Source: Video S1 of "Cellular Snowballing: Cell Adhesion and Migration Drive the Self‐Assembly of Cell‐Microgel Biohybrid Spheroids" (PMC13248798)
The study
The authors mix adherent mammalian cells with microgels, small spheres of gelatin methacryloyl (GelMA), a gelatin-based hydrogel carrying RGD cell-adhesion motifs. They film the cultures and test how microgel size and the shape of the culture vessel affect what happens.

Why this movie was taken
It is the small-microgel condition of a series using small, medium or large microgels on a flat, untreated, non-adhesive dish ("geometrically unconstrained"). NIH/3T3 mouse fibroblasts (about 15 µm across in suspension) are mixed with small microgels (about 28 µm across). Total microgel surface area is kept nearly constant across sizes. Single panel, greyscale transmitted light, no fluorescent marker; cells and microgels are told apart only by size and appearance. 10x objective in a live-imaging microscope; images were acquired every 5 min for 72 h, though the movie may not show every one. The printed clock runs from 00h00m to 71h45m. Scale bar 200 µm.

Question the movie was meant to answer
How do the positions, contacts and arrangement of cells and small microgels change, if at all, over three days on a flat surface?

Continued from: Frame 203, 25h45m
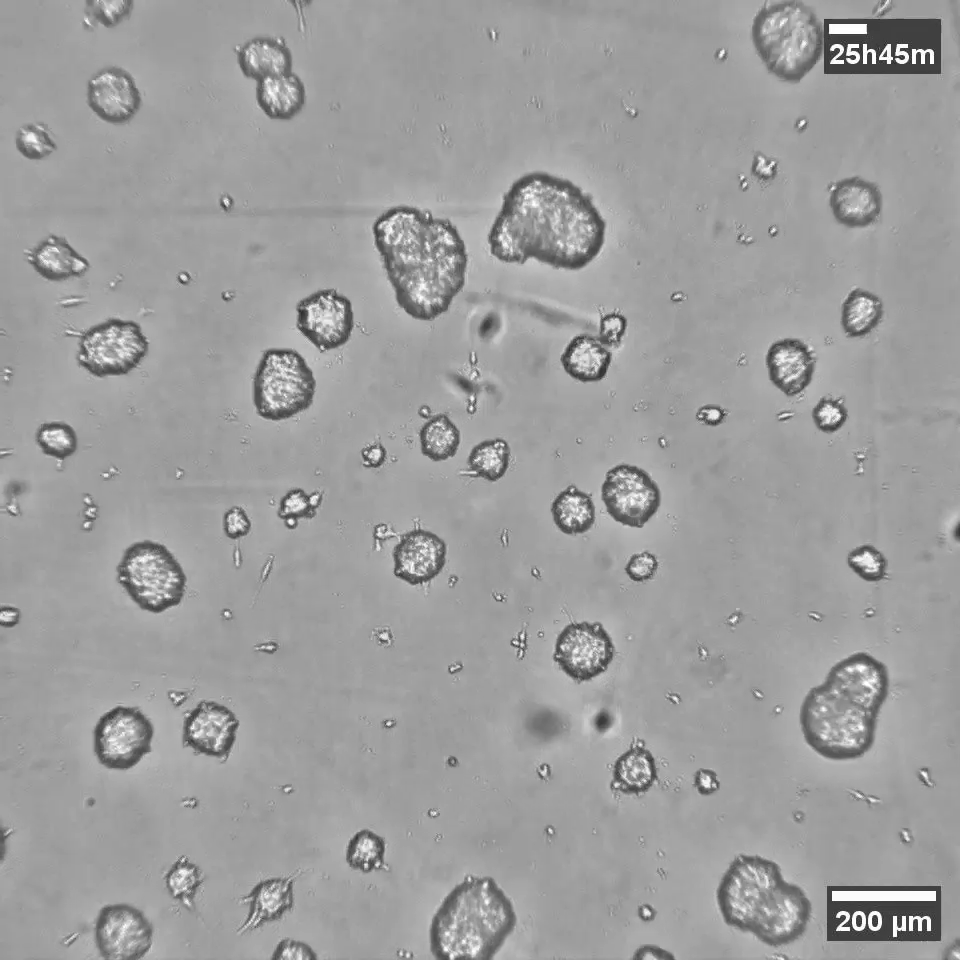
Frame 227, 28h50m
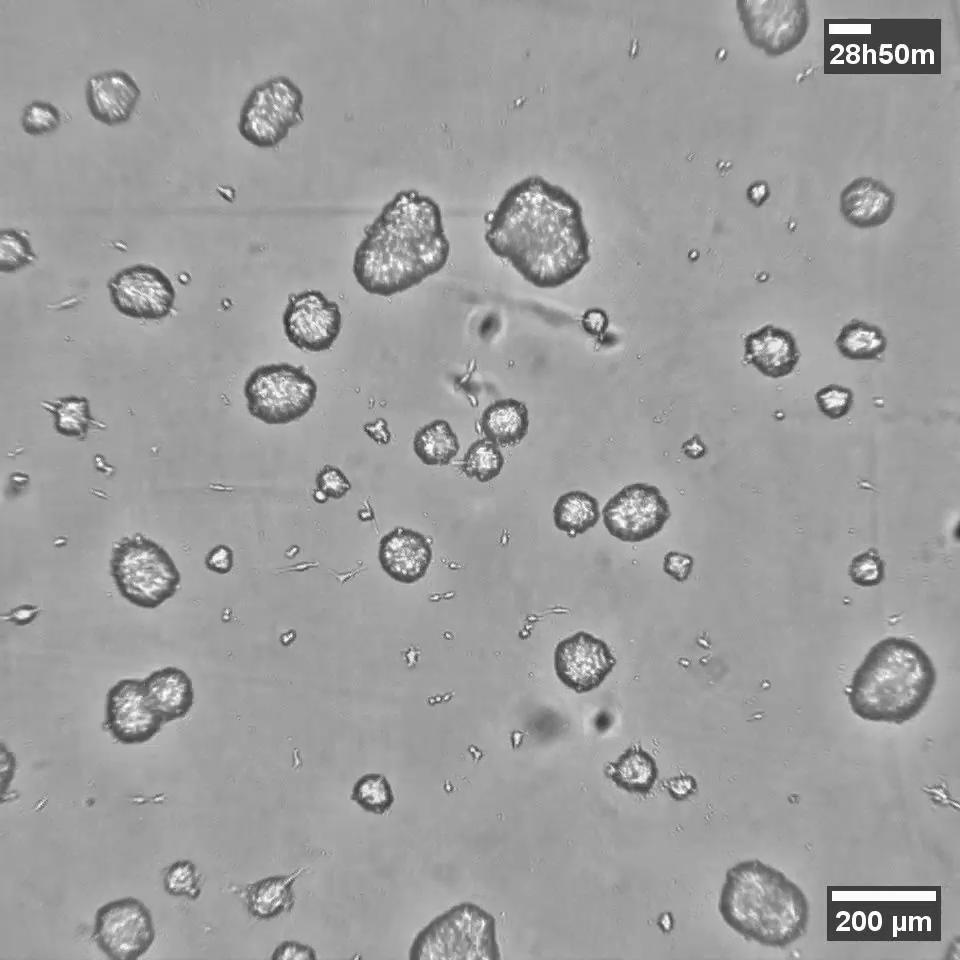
Viscous relaxation is erasing the older joints while new contacts prove selective. The right-hand and lower-right pairs lose their waists and become smooth ovals by 28h50m, and the large upper aggregate absorbs its hook, keeping only a flattened side. The smaller top snowman, joined since about 24h25m, is already one compact oval by 28h20m, again consistent with tension-driven flow finishing sooner in small bodies. At lower left, a spiky aggregate closes on its neighbour, touches by about 27h10m and has a broad neck by 28h50m.

Contact is not commitment, however. The central body I described reaching a spiky cluster leaves it by 26h15m, so that meeting was not a lasting adhesion; it travels about 200 µm to the small central aggregates, touching one by 28h50m, with no clear bridge pulling it. The two left-central neighbours meet or nearly meet around 28h20m, then part. Nearby aggregates stay almost still while it travels, so its own surface cells probably move it, by crawling or rolling. Such motion supplies encounters, while fusion probably needs cells to build enough cadherin or RGD–integrin contacts before the bodies separate.

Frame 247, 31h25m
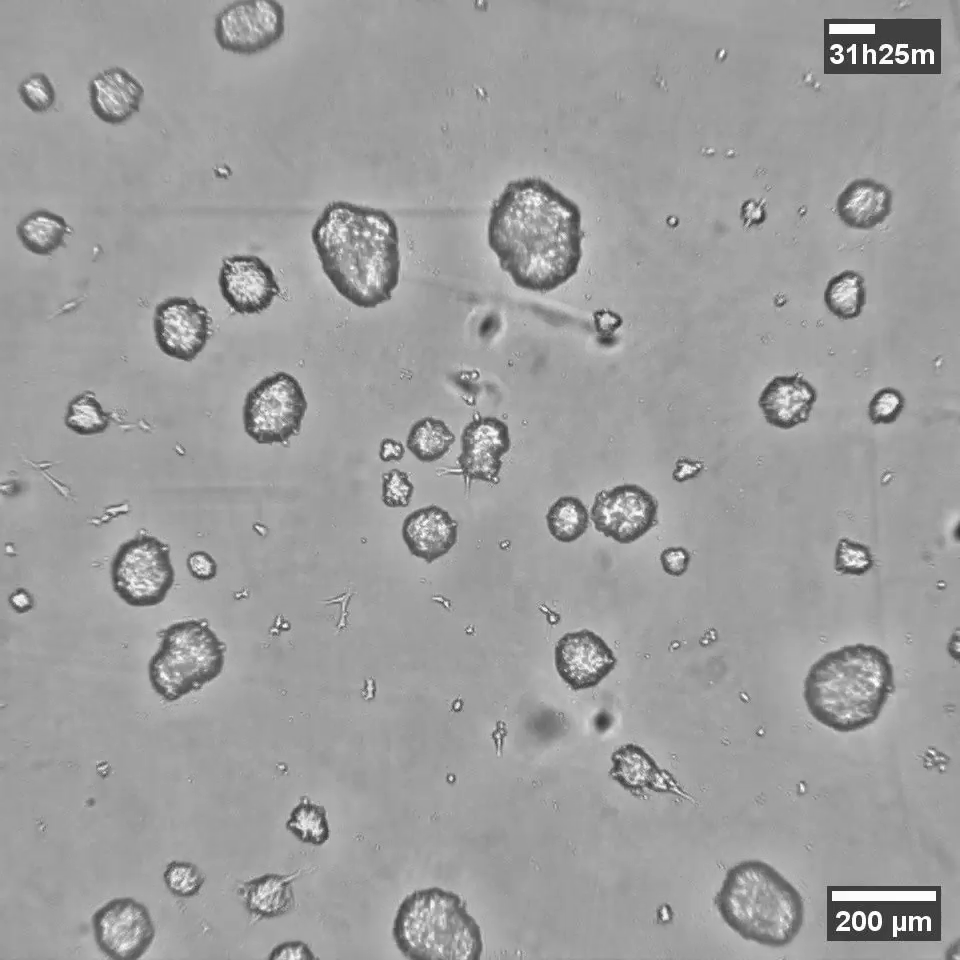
Contacts that hold become fusions, while proximity alone still does not commit aggregates. The central aggregate that was only touching its partner at 28h50m now shares a broad neck with it, so this visit, unlike the traveller's earlier one, did mature into adhesion; thin processes fan out from its lower side. The lower-left pair pivots and fills its cleft to a shallow notch, again as tension-driven flow would predict. By contrast, two small aggregates right of centre stay almost edge to edge without a neck, and the two largest upper aggregates move further apart.

Traction shows best in small groups. Left of centre, a spread, fan-like cell attaches to a small cluster by about 29h45m and holds its fan on the dish for an hour; then, between 30h50m and 31h05m, the cluster jumps to the fan's side, about 70 µm from where it sat at 30h30m, and the fan disappears into it. That cell probably gripped the dish weakly, then contracted. At lower right, a spiky cluster joins its neighbour and extends a long process outward, perhaps probing.

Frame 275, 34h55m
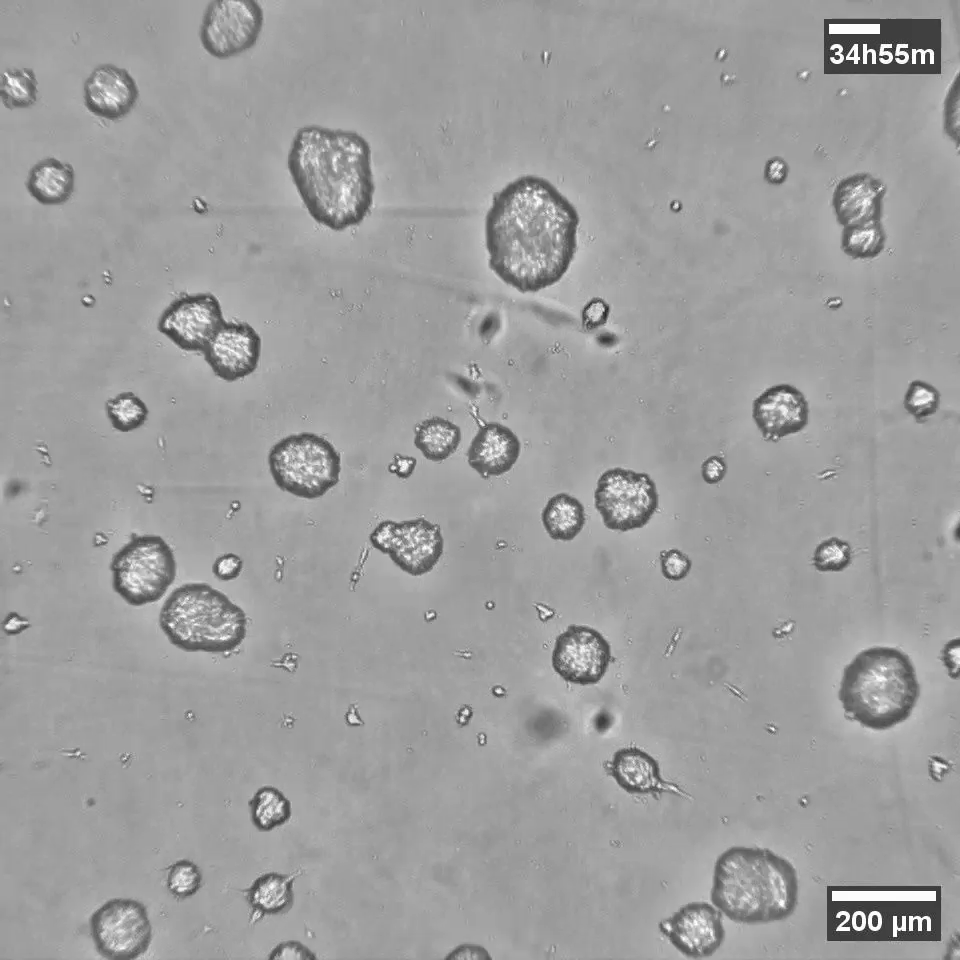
Free aggregates are still finding partners, and the new joints relax at the size-dependent pace seen before. The two upper-left aggregates, each about 100 µm wide, touch by 32h30m and share a neck by 33h15m, yet still have a deep cleft at 34h55m. A pair at upper right meets over the same period and also stays two-lobed. Older joints finish: the central pair becomes round by about 33h05m, some four hours after contact, and the lower-left pair fills its notch to form a smooth oval, as expected if tension drives cells and microgels to repack.

Small partners show how attachment can succeed or fail. Near the centre, one small cluster reaches an aggregate by 32h00m and becomes its knob. Another all but touches the same aggregate around 34h00m but is separate again by 34h10m, so a brief approach without a lasting bridge is not enough.

The large upper-left aggregate travels about 150 µm with no visible tether while its big neighbour stays in place, which speaks against a shared current and for movement driven by its own surface cells.

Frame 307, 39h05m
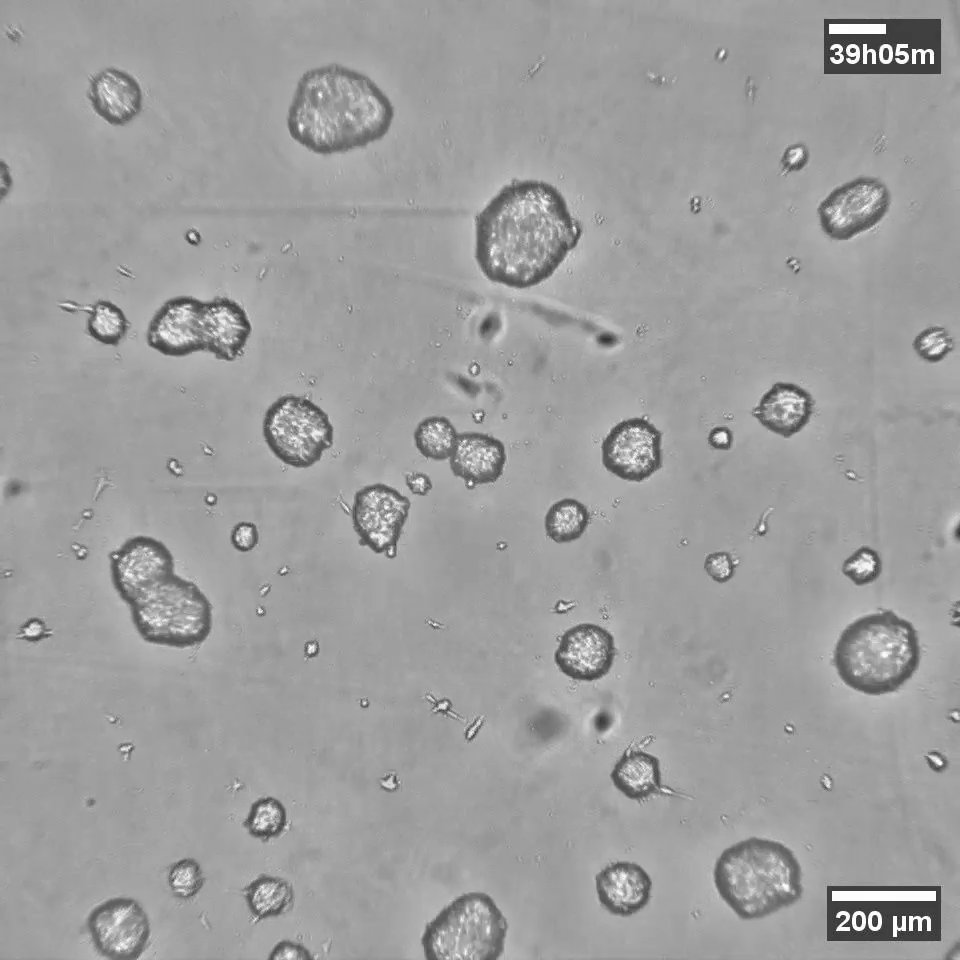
Traction and tissue flow are both still at work, but some fusions now look slower than their size predicts. The strongest case for pulling is near the centre: a Y-shaped cell spreads beside an aggregate that is still absorbing its knob and reaches its edge by about 38h25m. The aggregate creeps while the strand stays taut, then jumps about 100 µm to the cell's side between 38h55m and 39h05m, leaving only a short process visible. The cell probably gripped the dish and contracted until the aggregate's own footholds gave way.

The lower-left neighbours touch by about 36h and share a broad neck at 39h05m. The upper-right pair becomes a smooth oval, and the largest upper aggregate reduces a captured cluster to a small bump. Yet the small central pair, touching since about 37h05m, stays sharply pinched, and the upper-left pair keeps its waist after more than six hours. Aggregates of much the same size as the central pair fused within two hours at 17h30m–19h30m, so older tissues may be stiffer, perhaps from deposited matrix; mesenchymal spheroids also fuse more slowly when older and richer in matrix (PMC7387529). The lower-right neighbours part, so closeness again did not secure adhesion.

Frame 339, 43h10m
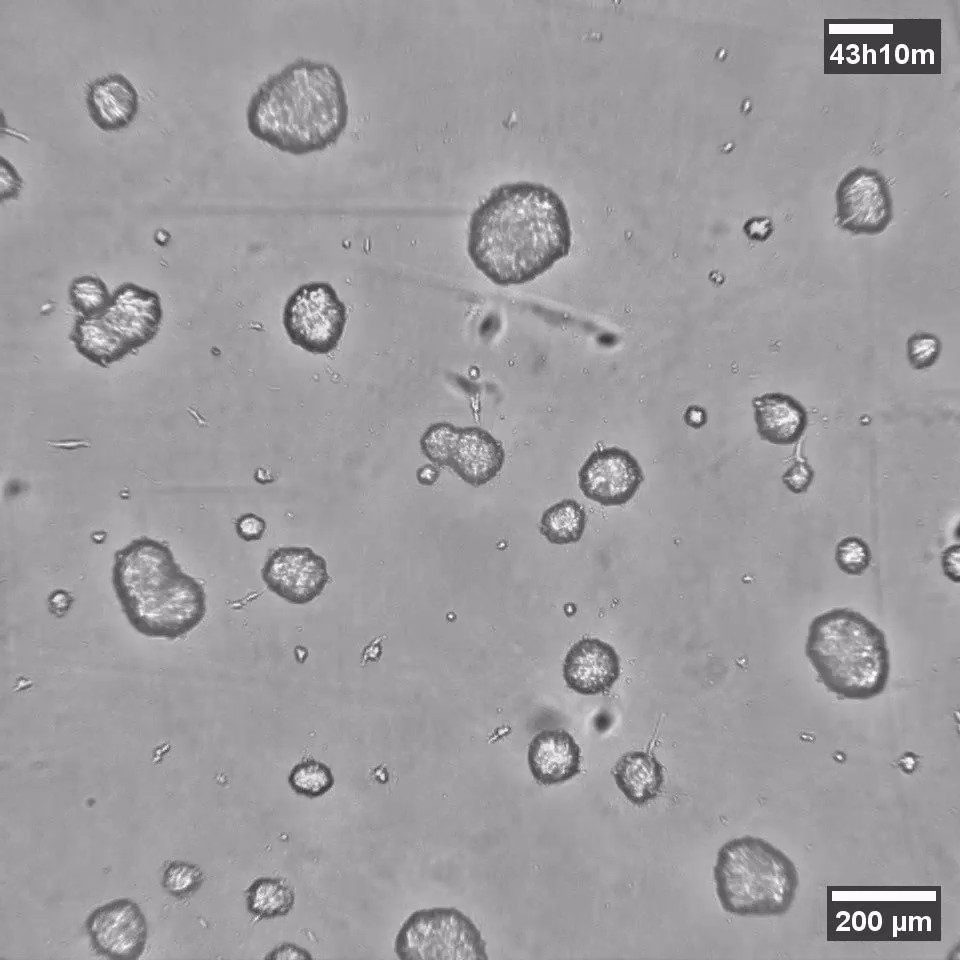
Fusion is moving forward but slowly, while spread cells can pull small tissues across the dish. The small central pair broadens its neck yet keeps a waist about six hours after contact, supporting the idea that older tissues flow less readily. The lower-left pair fills to a shallow notch and the largest upper aggregate absorbs its bump. The upper-left pair pivots and looks fuller by 41h10m, then gains a small third partner, touching by about 42h35m and still a distinct lobe.

On the right, a small cluster is tied by a fine process to a spread cell lying between it and an aggregate at 40h55m. Between 41h40m and 42h05m the cluster jumps about 125 µm to that cell, whose front then forms a strand to the aggregate; at 43h10m the strand is thick and the gap smaller. This is strong evidence for traction by a cell gripping the dish. The aggregate left of centre reaches or nearly reaches a small cluster around 41h40m, then shifts about 100 µm after 42h35m toward spread cells on its far side, and a strand links them at 43h10m. Those cells probably outpulled a weak or absent contact. By contrast, a lower-right aggregate travels roughly 280 µm in four hours with no visible strand, past neighbours that barely move and without joining them, so its own surface cells probably carry it, by crawling or rolling.

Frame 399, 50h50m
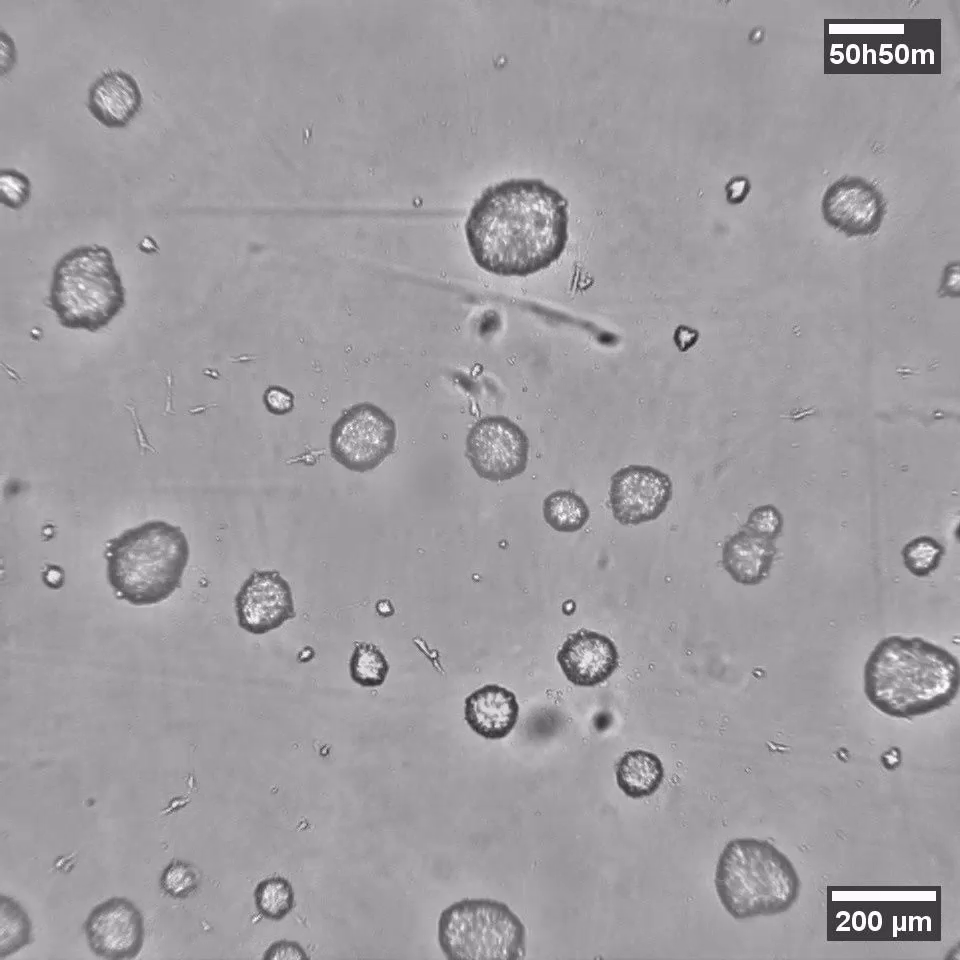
The older microtissues are still fluid: slow fusions now reach completion, so any stiffening has delayed their flow rather than arrested it. The pinched central pair takes in a small third cluster from about 43h55m, is a notched bean from about 46h05m, closes the notch by about 48h05m, some eleven hours after contact, and is round at 50h50m. The upper-left trio packs into an irregular mass by 45h45m and then a compact oval, while the lower-left pair loses its notch, all consistent with tension repacking cells and microgels.

On the right, the tethered small cluster reaches its aggregate by about 43h40m, supporting traction. It then sends long processes toward a second, smaller aggregate. The joined pair creeps toward this nearly stationary partner and, between 47h00m and 47h20m, jumps about 80 µm onto it. The spread cells probably act as both feeler and winch. The neck then holds as the pair swings round, though its waist remains at 50h50m.

One aggregate travels roughly 250 µm, passing close beside the central pair without fusing. A large upper aggregate moves out of the field, so fewer bodies does not mean only fusion. Slender, elongated cells on the dish again show that it offers some grip.

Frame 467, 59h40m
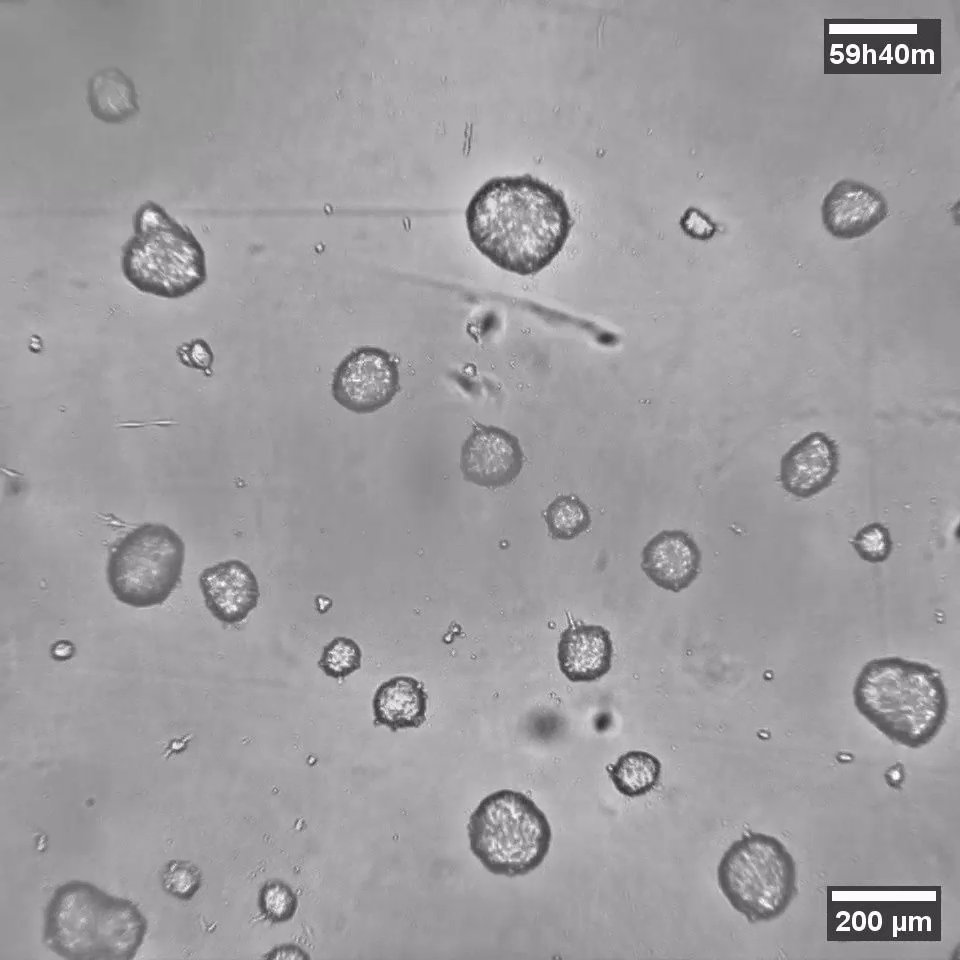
Fusion and relaxation continue even after two days, and speed still depends on size. On the right, the two-lobed aggregate loses its waist and is a smooth oval by 59h40m, about twelve hours after its knob joined. Two much smaller clusters at upper right meet between 55h15m and 56h45m and are one elongated body by 58h10m. The lower-left pair, touching by 53h45m, has a broad neck but remains two-lobed, and the upper-left aggregate keeps a distinct knob gained by 55h15m. These tissues remain fluid, probably with cells and microgels still repacking under tension.

Contact stays selective: two central aggregates touch or nearly touch around 53h45m, then part by roughly 100 µm, probably before firm junctions form. A small body lingers beside another central aggregate until 58h10m; by 59h40m it is gone and spikes reach its former place, suggesting capture by protruding cells. The large bottom aggregate travels about 200 µm and rounds up. From about 52h30m to 53h35m it trails a bright cell with a short process at its rear, so its surface cells probably touch the dish and may help drive the movement, which supplies further encounters.

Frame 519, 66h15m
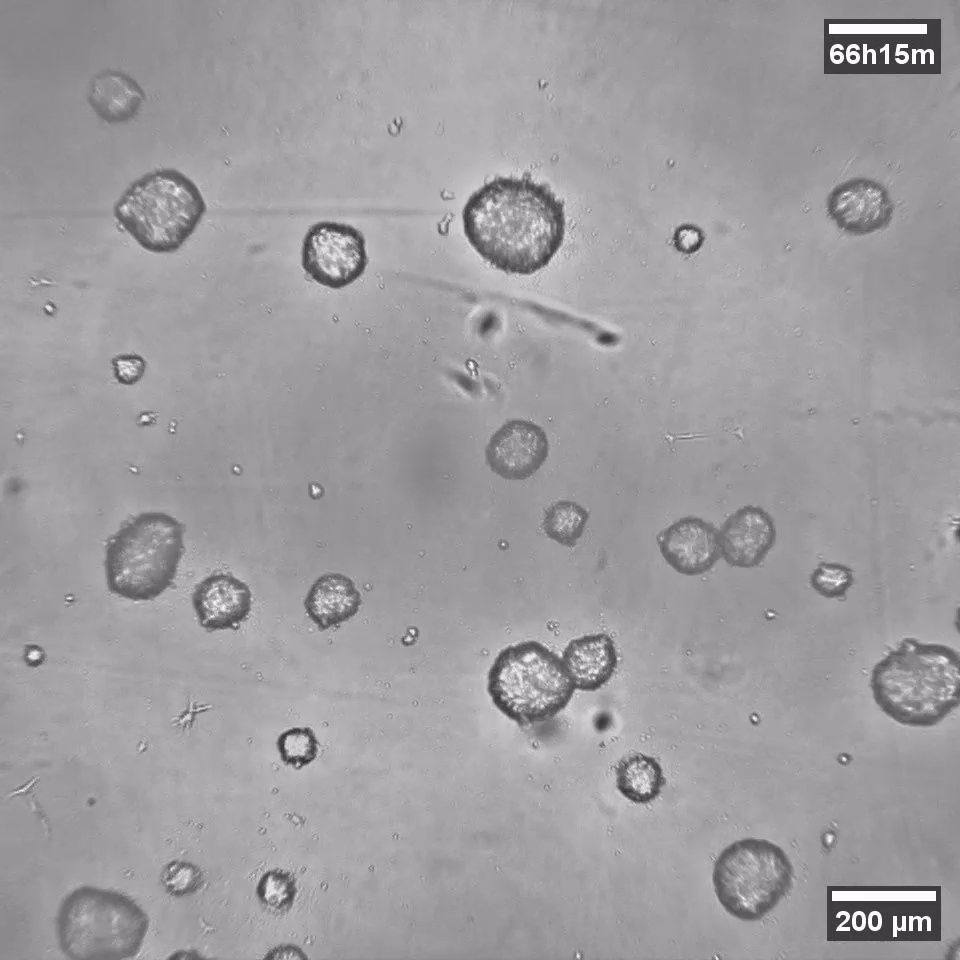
Motion of whole microtissues is still supplying new partners as older joints finish relaxing, so the system is approaching separate rounded tissues but has not stopped. The large bottom aggregate moves about 260 µm in under four hours with no visible tether and meets a nearly stationary neighbour by 63h30m. The neighbour's spikes point away from the joint, so it is not seen pulling; the traveller's own surface cells more probably carried it. Nearly three hours later the pair stays together with a sharp cleft, so adhesion is probable but tissue flow has barely begun. Right of centre, two aggregates close a gap and touch by about 65h55m; their contact is too new to judge.

The upper-left aggregate turns, carrying its knob with it, and absorbs it into a nearly round body about eleven hours after capture. The lower-left pair fills its notch over a similar time, consistent with slow repacking of cells and microgels under tension. Two small left-central aggregates nearly meet at 60h45m, then separate by almost 300 µm. Branched, spread cells on the dish again show some grip.

